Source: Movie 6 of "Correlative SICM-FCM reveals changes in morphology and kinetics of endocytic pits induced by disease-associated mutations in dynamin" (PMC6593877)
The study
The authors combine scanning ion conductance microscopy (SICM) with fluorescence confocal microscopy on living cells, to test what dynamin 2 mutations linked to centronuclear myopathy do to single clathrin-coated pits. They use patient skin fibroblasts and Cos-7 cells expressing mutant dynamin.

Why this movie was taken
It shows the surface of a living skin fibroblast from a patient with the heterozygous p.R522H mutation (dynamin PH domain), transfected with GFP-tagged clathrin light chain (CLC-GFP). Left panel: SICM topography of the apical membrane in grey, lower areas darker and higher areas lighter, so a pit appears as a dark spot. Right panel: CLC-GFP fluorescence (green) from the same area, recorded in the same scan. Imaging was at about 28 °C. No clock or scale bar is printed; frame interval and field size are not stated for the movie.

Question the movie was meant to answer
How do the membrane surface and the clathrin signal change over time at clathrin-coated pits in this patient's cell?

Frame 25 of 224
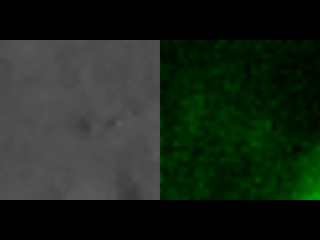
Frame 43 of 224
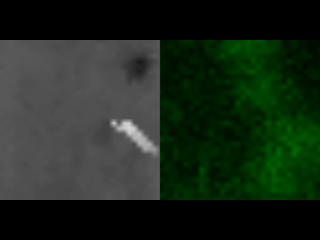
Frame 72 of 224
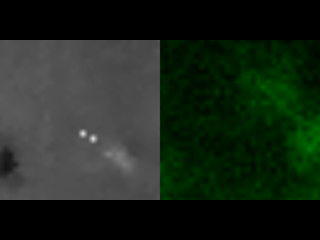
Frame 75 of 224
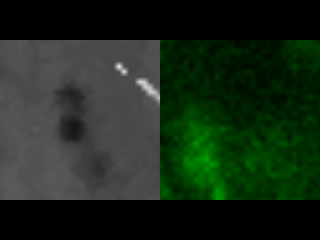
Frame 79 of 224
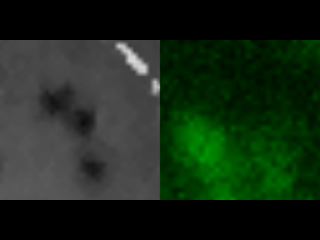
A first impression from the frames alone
The later channel offset gives the first large pit a clathrin partner that outlasts it. Notes 2 and 3 left this pit without a coat because no CLC-GFP lay directly over it. From about 75 to 204, clathrin sits at a nearly constant displacement from its pits, roughly a fifth of the field sideways and about an eighth downward. Applied by eye to frames 38, 43 and 51, that displacement places the upper clathrin band close to the large pit, and the band shifts toward the same edge as the pit does. The pit shallows by 51-57 and is gone by 62-64, but the band is still there at 64-70. This repeats the order at the last deep pit, opening lost first and clathrin later, in a separate pit outside the cluster. If the offset is instrumental, the early 'clathrin-independent' reading should be revised. The order itself fits closure before uncoating, a constricted uncut neck, or an abortive flat coat.

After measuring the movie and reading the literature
Misaligned channels hid clathrin beside a pit
In this movie the clathrin picture is shifted against the surface picture, and once that is corrected one early pit that seemed to lack clathrin lies on a clathrin band in all seven scans where it is seen, but whether the clathrin outlasts the pit is shown in only two scans, at the edge of the view.

The question was whether the first large pit in this p.R522H fibroblast, which seemed to lack clathrin, has a clathrin partner that outlasts it once the channels are aligned.

The limits come first. There are no beads, no stated scan time, and the pit goes flat beside the edge of the field. The end of its clathrin is never recorded, and no control pit was measured.

The misalignment itself is real. Over 37 scans clathrin follows pit depth best about 30 px left and 30 px down in a 160-px field (r 0.63, against -0.02 unshifted), with a bootstrap error of 1-1.4 px. Three of five other movies have offsets that are stable between halves, each in a different direction; one is unstable and one unusable. Pit and coat should not separate in different directions in different recordings, so I infer that pipette and laser, which should be coaxial, were not.

With a fixed shift this one pit has high clathrin in 7 of 7 scans, at percentiles 80-96 against 1-13 unshifted. Moving the same track by 625 other displacements does as well in 2.4-2.9% of cases by percentile, or 6.4% by brightness. A separate clathrin spot lies near the prediction in 3 of 7 scans. Against this, the early pit alone does not recover the offset, and no clathrin is seen there one scan earlier. The pit is probably coated, and 'clathrin-independent' is no longer supported.

The order of loss is weaker. The pit shallows from 49 to 26 grey levels and is flat in scans 61 and 65, while clathrin at its site is at percentiles 95 and 99. After that a second patch confuses identity, and the field then jumps. The one later pit is the better case: depth is near noise in four scans, 208-218, with clathrin at percentile 99-100, lost by 222. Two of two pits are compatible, one convincingly.

This order is known. HS-AFM with confocal imaging saw clathrin leave 39 s after closure in COS-7. The source paper states the same order for control fibroblasts and infers an uncoating defect for p.R522H.

Verdict: a useful registration correction that makes an apparent exception ordinary. Closure before uncoating is likeliest but inferred; exit from view, a neighbouring patch, flattening and an uncut neck remain open.

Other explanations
Pit leaves the field instead of closing, about 25%. For: its centre reaches x=150 of 160 at 58 and landmarks drift right. Against: the site inferred from CLC is inside and flat in 2 scans (61, 65).
Neighbouring clathrin patch takes over the predicted spot, about 30%. For: an upper patch moves from (88,13) at 50 to (117,16) at 65 and merges; CLC and topography drift disagree at 65-68. Against: a patch at (117,45) is already present at 61.
Abortive flattening leaving a flat coat, about 20%. For: fitted depth falls from 49 to 26 over about four scans, less abrupt than the paper describes for p.R522H. Against: FWHM stays 20-24 px from 40 to 54; the wider 33 at 58 is an edge fit.
Constricted uncut neck: cannot be separated from scission by a measurement of the opening only. The later pit also shallows gradually, 71 to 24 over 186-204, so gradual loss does not single out one rival.
Pit without clathrin that lies by chance over a band, about 12%: co-drift null 2.4-6.4%.
Real separation of pit and coat, under 5%: stable vectors differ in direction between movies.

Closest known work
PMC5953504 (opened, passages) is nearest: HS-AFM plus confocal in COS-7. Same: clathrin remains 20-30 s after the pit closes and disappears 39 +/- 13 s after closure (n=35); pit-to-fluorescence offset is measured (38 +/- 13 nm, n=8) and attributed partly to scan timing. Differs: COS-7 cells without the mutation, calibrated time. Left as new here: only that the order is compatible with 2 pits in one p.R522H fibroblast, and that this movie file is misregistered.
PMC6593877, the source (opened): same order stated for control fibroblasts, uncoating defect proposed for p.R522H.
PMC2731173 (not opened, abstract): coated pits and plaques, relevant to the flat-coat rival.
PMC10393992 (not opened, abstract): asymmetric pit closing by HS-AFM.

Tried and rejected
224 frames as independent: rejected, 63 scans. Offset as biology: rejected, stable vectors differ between movies. Shuffled-scan p 0.0006 as proof of identity: rejected, common drift explains it; replaced by the co-drift null. My earlier '4 of 5 movies' for the offset: narrowed to 3 of 5 after the split-half test. Recovering the offset from the early pit alone: failed over 36-58. Frames 68-72 as proof of persistence: rejected, patch identity ambiguous. Clathrin rising before the pit: not seen. Matching Fig 3E to the movie by eye: not achieved. A check printed nothing and was redone.

